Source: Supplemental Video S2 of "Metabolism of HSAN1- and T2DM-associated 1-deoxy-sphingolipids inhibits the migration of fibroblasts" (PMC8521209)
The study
The authors add sphingoid bases, either canonical (sphinganine, sphingosine) or atypical 1-deoxy forms that are raised in the neuropathy HSAN1 and in type 2 diabetes, to cultured NIH-3T3 mouse fibroblasts, and film them in a scratch assay used as a simple wound model.

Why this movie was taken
It is one of a set of films comparing treatments. The caption gives only the number; from the text this one is most likely cells given 1-deoxy-sphinganine (1-deoxySA), but the treatment is inferred and the dose is not stated. A confluent layer was treated with Mitomycin C for 2 h to stop proliferation, scratched with a pipette tip, rinsed, and given medium with the treatment. Single panel, phase contrast, no fluorescent marker; the cell-free gap lies between two cell sheets. The methods state 6.4x magnification, one image every 30 min for 48 h; the file has 96 frames. No clock or scale bar is visible in the frames supplied.

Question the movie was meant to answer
How do the cells and the gap area behave over time under this treatment, and what do the cells look like?

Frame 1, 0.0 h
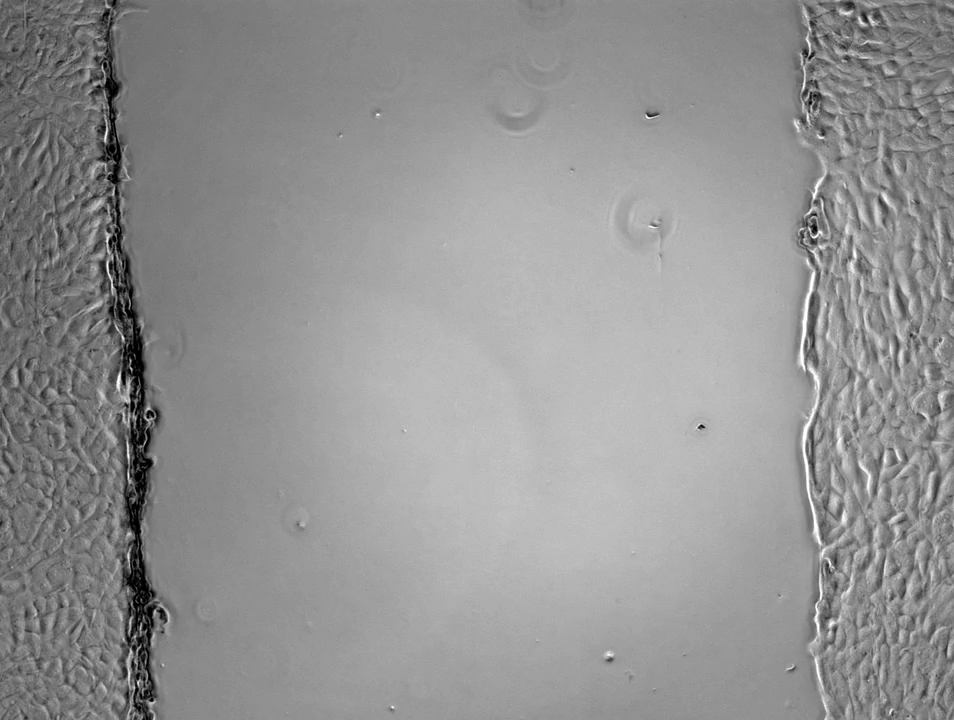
Two confluent sheets of NIH-3T3 fibroblasts face each other across bare substrate, just after the pipette tip tore away the cells between them. Fibroblasts at such an edge normally lose contact inhibition on their free side. Rac-driven actin polymerization then pushes out lamellipodia, new integrin adhesions grip the substrate, and myosin pulls the rear forward, so cells stream in, often loosely and singly because their cell-cell junctions are weaker than those of epithelia. Mitomycin C crosslinks DNA and blocks proliferation, so closure should depend mainly on migration and spreading.

The experiment asks whether a sphingoid base, probably 1-deoxySA, disturbs this. Lacking the C1 hydroxyl, 1-deoxySA cannot be phosphorylated to an S1P-like product or built into complex sphingolipids, and in other work it and its metabolites disrupt actin and damage mitochondria and ER.

At this point the cells look healthy and have not begun to migrate: they are flat, tightly packed, polygonal to spindle-shaped, and the gap holds only scattered debris. One margin is a thick, phase-dense ridge, probably cells scraped and rolled up by the tip; the other is a cleaner, bright-rimmed border with a few clumps. Neither shows broad lamellipodia, so this is the mechanical injury before any clear response to wound or lipid.

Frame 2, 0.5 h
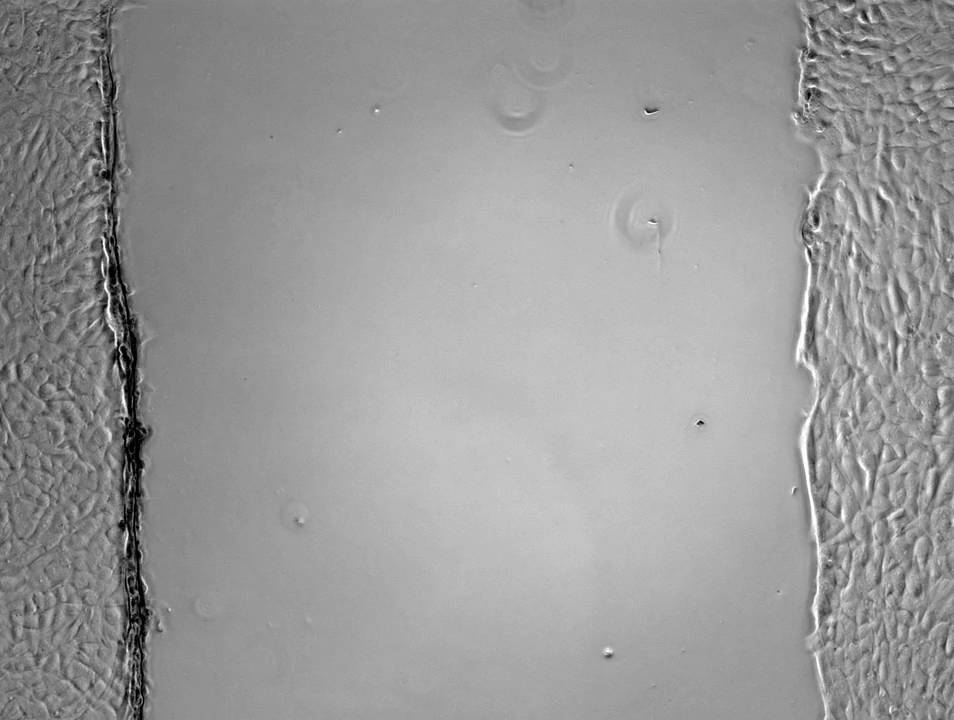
The torn margin is consolidating rather than migrating. Over this half hour the rolled-up ridge has narrowed and pulled slightly back toward its sheet, and the loops and rounded bodies hanging from it have mostly disappeared or been drawn into compact knots. Cells freed from tension on one side probably contract through actomyosin, tightening the fold, while poorly attached or dying cells and matrix detach. Passive elastic recoil of the peeled sheet could produce the same narrowing.

A few thin, pale tabs project from beneath the ridge onto bare substrate, but they were already there and have not clearly advanced. They could be early lamellipodia or remnants of torn cells.

The opposite margin has barely moved, though its clumps look somewhat flatter. Behind both edges the fibroblasts remain attached and confluent. Cells often need an hour or more to polarize after scratching, so this lack of advance says nothing yet about the lipid treatment.

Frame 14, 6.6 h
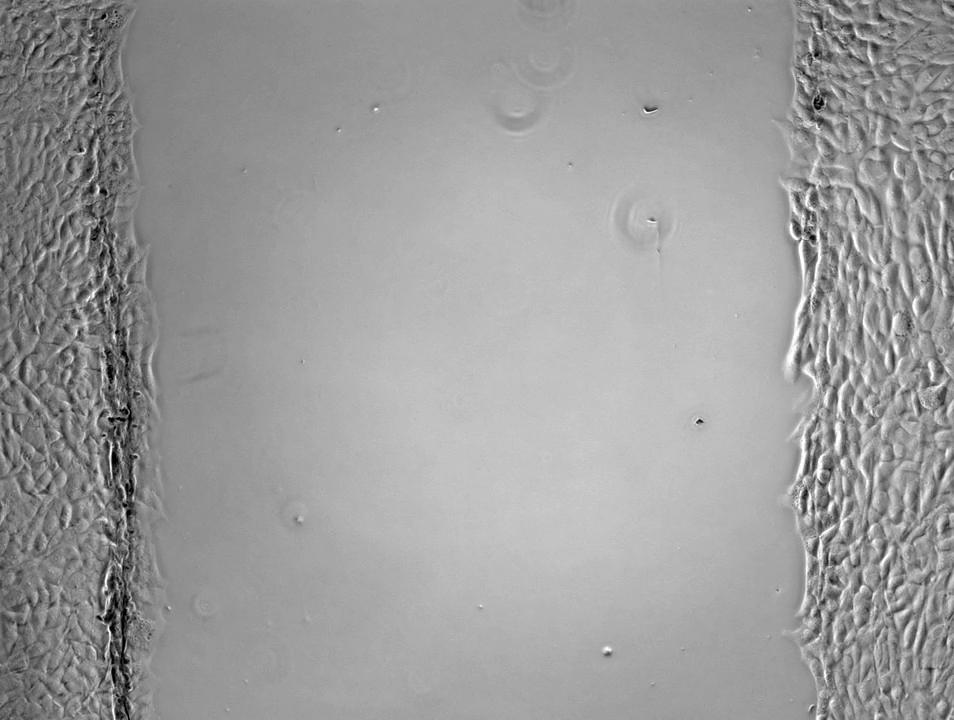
Cells at both margins have now started to spread into the wound, but as a short, coherent fringe. From about 1 h, thin lamellae extended from beneath the torn ridge, and from about 2.5 h they merged into an almost continuous, scalloped apron. This makes the pale tabs seen earlier more likely live protrusions than torn remnants. Rac- and Arp2/3-driven actin assembly on new adhesions probably powers this. Meanwhile the ridge has loosened and broken into fragments, as if folded cells are re-spreading while dead material stays behind.

The opposite margin lost much of its smooth, taut border from about 3.5 h and now bears short pointed protrusions, although one stretch still looks taut. The gap has narrowed only slightly, and no cell has detached to migrate alone, so this is mostly edge spreading.

Within both sheets the fibroblasts have sharper, more raised outlines, perhaps from contraction or weakened adhesion, though a focus shift could contribute. The slow start cannot be blamed on the lipid: the companion film that closes best, probably the control, has gained no more ground by this time.

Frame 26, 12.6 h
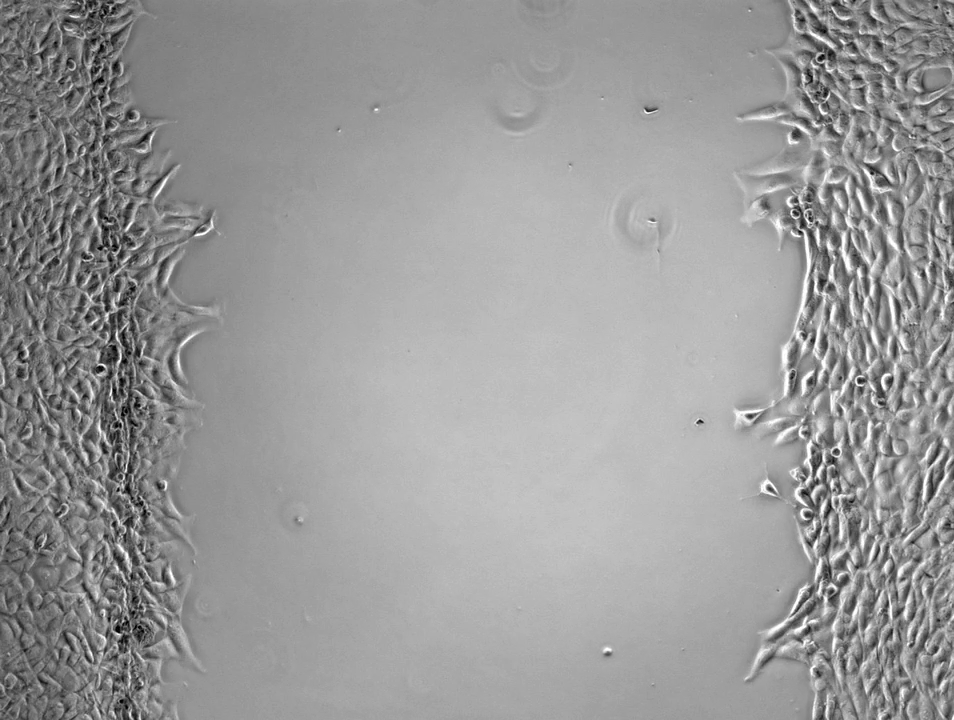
The wound edges have switched from spreading as a fringe to advancing through separate leader cells, with tips on both sides about one cell length ahead and concave, taut borders between them. Rac-driven protrusion probably pulls these cells forward, while actomyosin tension along the border holds back their neighbours. On the cleaner margin, one stretch of cells lies parallel to the wound and has not advanced.

One leader there lost its broad contact with the sheet between about 9.6 and 10.6 h, but a fine tether still links it. It has since barely moved and shrunk to a compact body with thin processes, as expected if its rear has not released while its front fails to spread.

From about 9.6 h, fibroblasts behind that margin rounded into refractile clusters, and scattered round cells now appear deeper in the sheet. After Mitomycin C, this is more likely adhesion loss, contraction or early death than mitosis. It makes a focus shift a weaker explanation for the raised outlines noted earlier. In the companion film that closes best, probably the control, the sheets stay largely free of round cells at this time, so scratch injury or Mitomycin C alone fits less well. Lipid-induced actin damage would fit, but the treatment is inferred.

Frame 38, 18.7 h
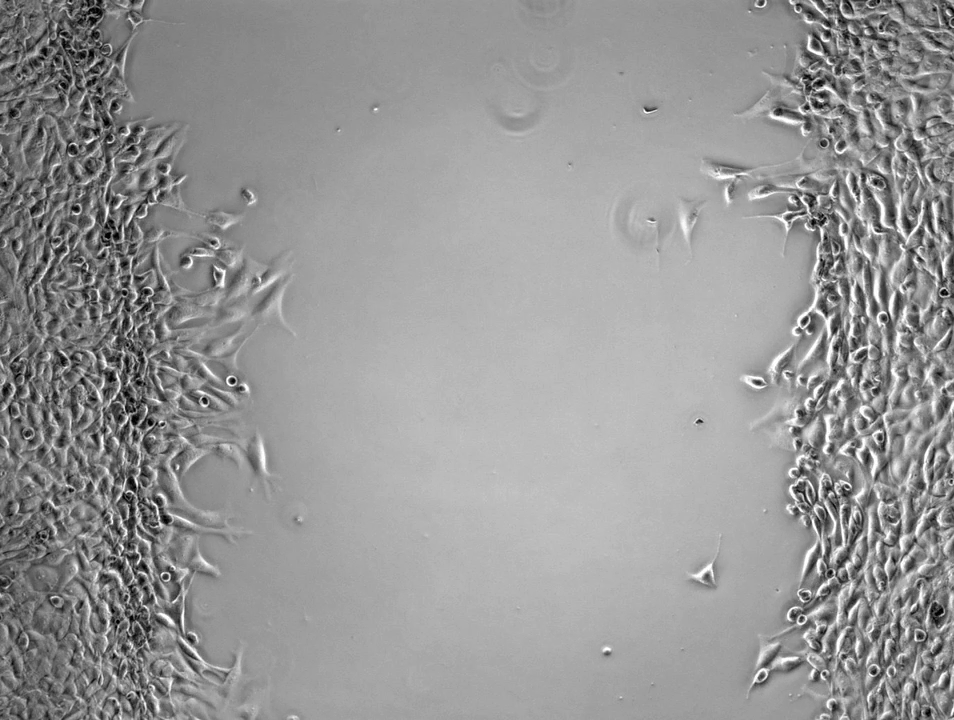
The fibroblasts can still crawl, but they are losing cohesion and stable spreading, so the wound fills with scattered cells rather than closing. From the torn margin's middle, leaders advance another cell length or so as a loose, fenestrated group, while the rest of that edge gains little. The cleaner border stays almost in place.

The tethered leader released its rear and repolarized by 14.7 h. It extended a front lamella, moved fastest until about 15.7 h, then slowed into a compact body with a thin tail, so rear attachment had probably been holding it back. Higher on that margin, a second cell broke free by about 15.2 h, flattened, then narrowed and stalled.

Several protrusions failed. One leader rounded and was gone from its outpost by 14.7 h. On the torn side, a foremost cell pulled free around 15.7 h, stretched into a spindle by 17.2 h, then retracted both ends and became a small refractile body by 18.2 h. Rounded cells now stud both sheets, suggesting that contraction is overcoming adhesion, or early death. Disrupted actin or adhesion under 1-deoxySA would fit, but Mitomycin C toxicity remains possible.

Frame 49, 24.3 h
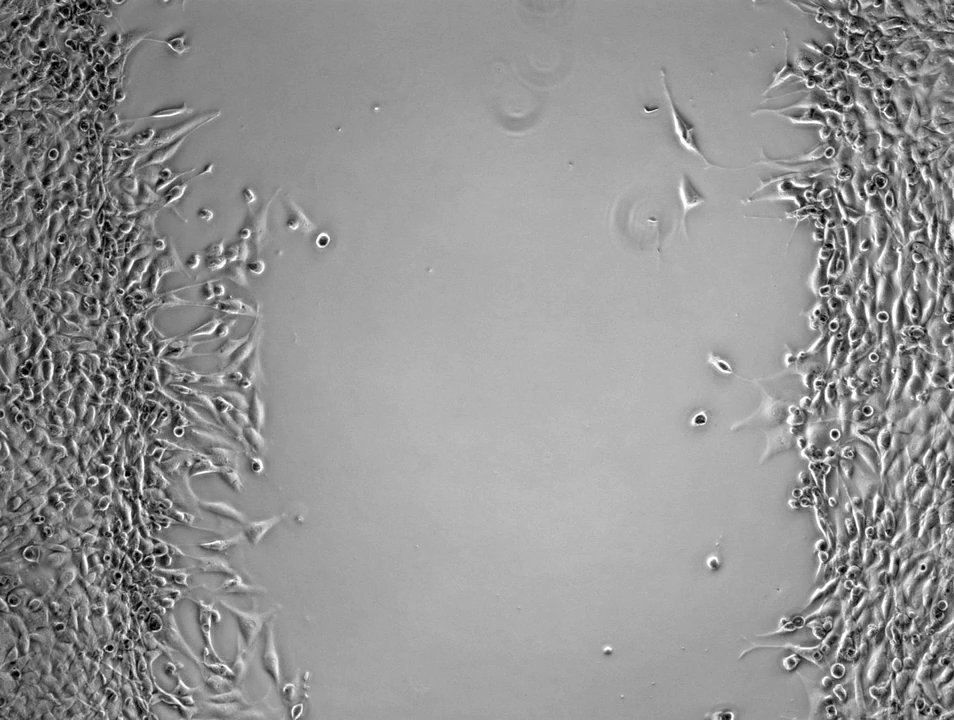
Adhesion and spreading are now failing faster than migration fills the wound. The solo leader that had repolarized collapsed into a sphere by 19.2 h, leaving a retraction fiber, and stayed round and in place without dividing. Mitosis usually completes within an hour or two, so this points to lost adhesion or death.

The torn margin's foremost group also broke up. Several of its cells rounded, including a spread leader that rounded between 22.2 and 23.2 h and then shifted further into the gap. Farther along that edge, leaders still extended modestly, leaving oval holes between stretched cells.

On the cleaner margin, a leader that had rounded broke free by 21.7 h, re-elongated and crawled until it reached debris near 23.2 h, then rounded again by 24.3 h, so a round shape can be temporary. A follower trails a thin tether, and another cell, still joined to the sheet by a fine thread, has stretched into a long, narrow spindle. Polarity and contractility therefore persist. Broad lamellae are scarce among the separated cells, although flat cells remain at both margins. Weak Rac-driven protrusion or adhesion could explain this.

Refractile round cells have multiplied deep in both sheets, far more than in the companion film that closes best, so scratch injury or Mitomycin C alone is a weaker explanation.

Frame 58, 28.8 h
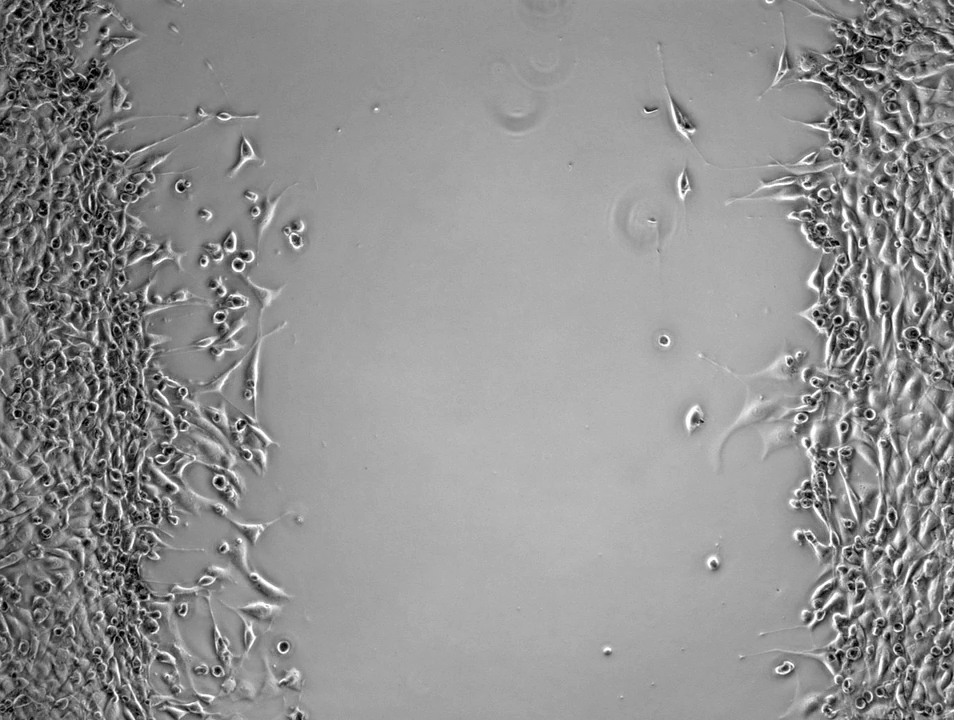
The leaders are coming apart from the sheet that fed them, so the fringe at the torn margin thins without closing the wound. Its front gained little, while many cells behind it narrowed or rounded from about 25.3 h. They left fine, partly beaded strands, probably retraction fibers, across widening bare spaces. Contraction seems to outlast adhesion, and early death could add to this.

Motility persists in individual cells. A tethered cell near the top of that margin broke free by 24.8 h, then crawled along the wound rather than across it, drawing out a long, straight retraction fiber; by 28.8 h it had opened a forked lamella. On the cleaner side, the follower lost its tether, crept inward as an oval and rounded between 27.3 and 28.3 h. The earlier sphere has not respread.

Next to the follower, flat marginal cells pushed out a broad, curved lamella, so actin-driven protrusion is not uniformly lost. This unevenness suggests that cells differ in how strongly the treatment affects them.

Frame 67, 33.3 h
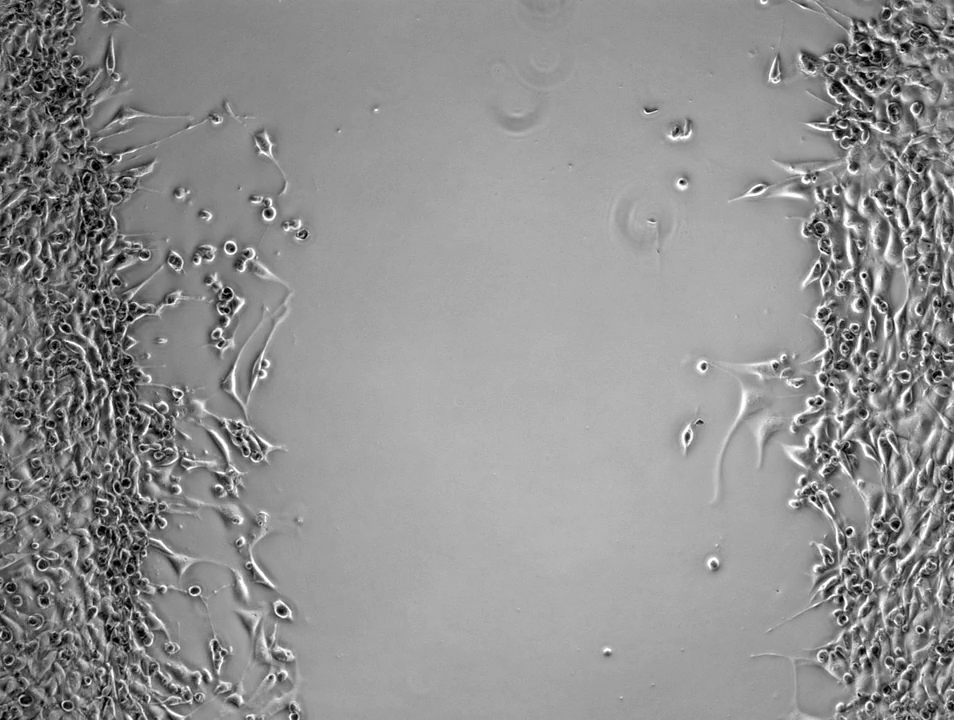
Contraction and loss of adhesion are now reversing much of the fringe. At the torn margin, cells at the tip of the spread fan rounded one after another from about 29 h, and the spread cells behind them condensed between about 32.3 and 33.3 h, leaving beaded knots whose links to the sheet thinned or broke. The sheet edge has receded slightly, so wide bare spaces now separate it from the outposts. One pointed leader rounded between 29.3 and 30.3 h and by 30.8 h left a pale, granular body. It may be dead, though a flattened, damaged cell that is still alive cannot be excluded.

On the cleaner side, the long spindle collapsed by 30.3 h, and its neighbour had shrunk to a sphere by 29.3 h. The broad lamella narrowed into concave arms, one of them longer, as expected if tension outweighs Rac-driven spreading.

Rounding is not always final: one compact escapee re-elongated by 31.3 h but barely moved. A torn-margin cell also extended a new process. Protrusion therefore still works in some cells. The movie itself does not report whether the lipid causes this.

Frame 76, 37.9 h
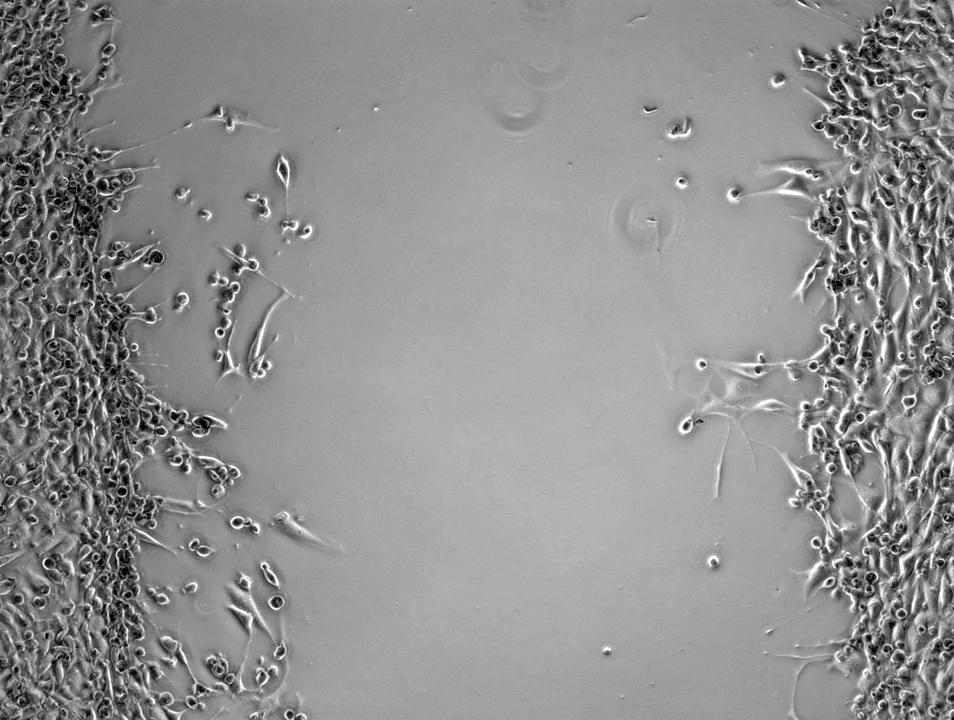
Tension is now snapping the last bridges between the torn sheet and its outposts, so the fringe is turning into islands. A stretched cell spanning a bare space rounded at mid-span by 36.4 h, and its tethers had parted by 37.9 h. The knots above it were drawn closer to the sheet. This order fits actomyosin contraction pulling on weakening adhesions. Some collapsed bodies lie in pairs; with Mitomycin C, blebbing or neighbours rounding together seems likelier than division.

Active migration survives in a few fibroblasts. Near the top of this margin, one pulled off the sheet around 35 h, moved quickly to an outpost beside a strand that already ran there, then flattened and settled. Lower down, a flat leader extended a broad lamella from 34.4 h and kept it through 37.9 h while its follower rounded. The lamella grew out where the pale, granular body lay, so either that cell recovered or a neighbour spread beneath it. Protrusion can thus be held for hours on stable adhesion.

On the cleaner side, the curved lamella shrank into a thin web, though a faint new protrusion lies ahead of it. A pointed leader rounded by 36.9 h.

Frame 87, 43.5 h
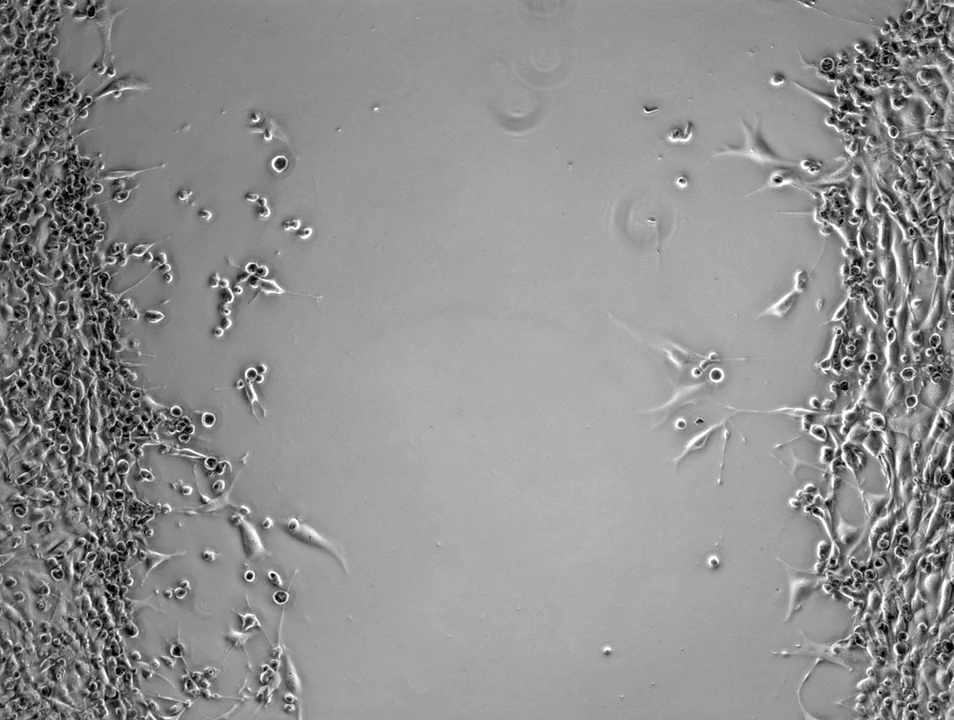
Contraction is now turning the cleaner side's web into islands as well, but surviving leaders there are spreading again. Behind the faint protrusion noted earlier, one cell condensed into an angular body by 39.9 h and a sphere by about 41.4 h. The upper tether to the sheet broke around then. The cells ahead nonetheless kept broad, pointed lamellae reaching into the gap, and a lower spindle turned its front inward while still tethered. Rac-driven protrusion and adhesion therefore remain usable in some cells after others fail.

Higher on that margin, a leader spread a forked lamella, and the rounded leader was drawn back by 39.9 h and regained processes. A spindle pulled away from the sheet around 39 h, crawled inward on a thin trailing fiber, then nearly stalled from 41.4 h.

Across the gap, the cell that had earlier crawled along the wound rounded by about 39 h; its tail parted by 40.4 h and it did not respread. The fast migrant near it stayed flattened among the outpost's small bodies after the strand to the sheet broke. A long cell shortened into its knot, although the flat leader persists. With most of the wound open, isolated motility is not producing closure.

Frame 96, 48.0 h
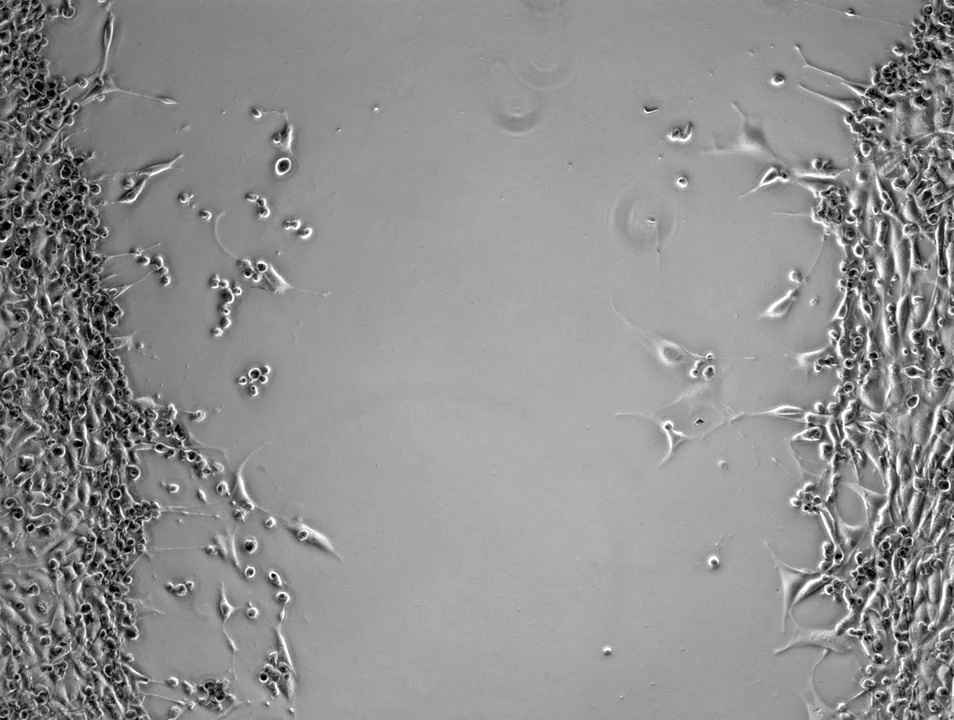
By the end of the movie, single fibroblasts still protrude and crawl, but the sheets have not advanced as units and most of the wound stays open. In the cleaner side's island, the foremost cell flattened until its nucleus showed, and the lamella below it thinned into a broad veil, so adhesion and spreading are still possible. The large sphere beside them shrank abruptly to a small, irregular body between 46.0 and 46.5 h rather than respreading, which suggests death. The lower spindle shortened from about 44.5 h, crept inward and ended as a compact, three-armed cell touching the rounded escapee beside the debris. Nearer the sheet, the rounded leader that had regained processes elongated, while the inward-crawling spindle stayed stalled.

On the torn side, one knot's elongated cell rounded by 45 h, and a flat neighbour of the persisting leader collapsed around then. That leader has narrowed, and new spindles extend near the top.

This turnover fits unstable adhesion and actin under 1-deoxySA. In the companion film that closes best, probably the control, the sheets remain mostly spread and keep advancing to the end, so Mitomycin C alone is unlikely to explain it.

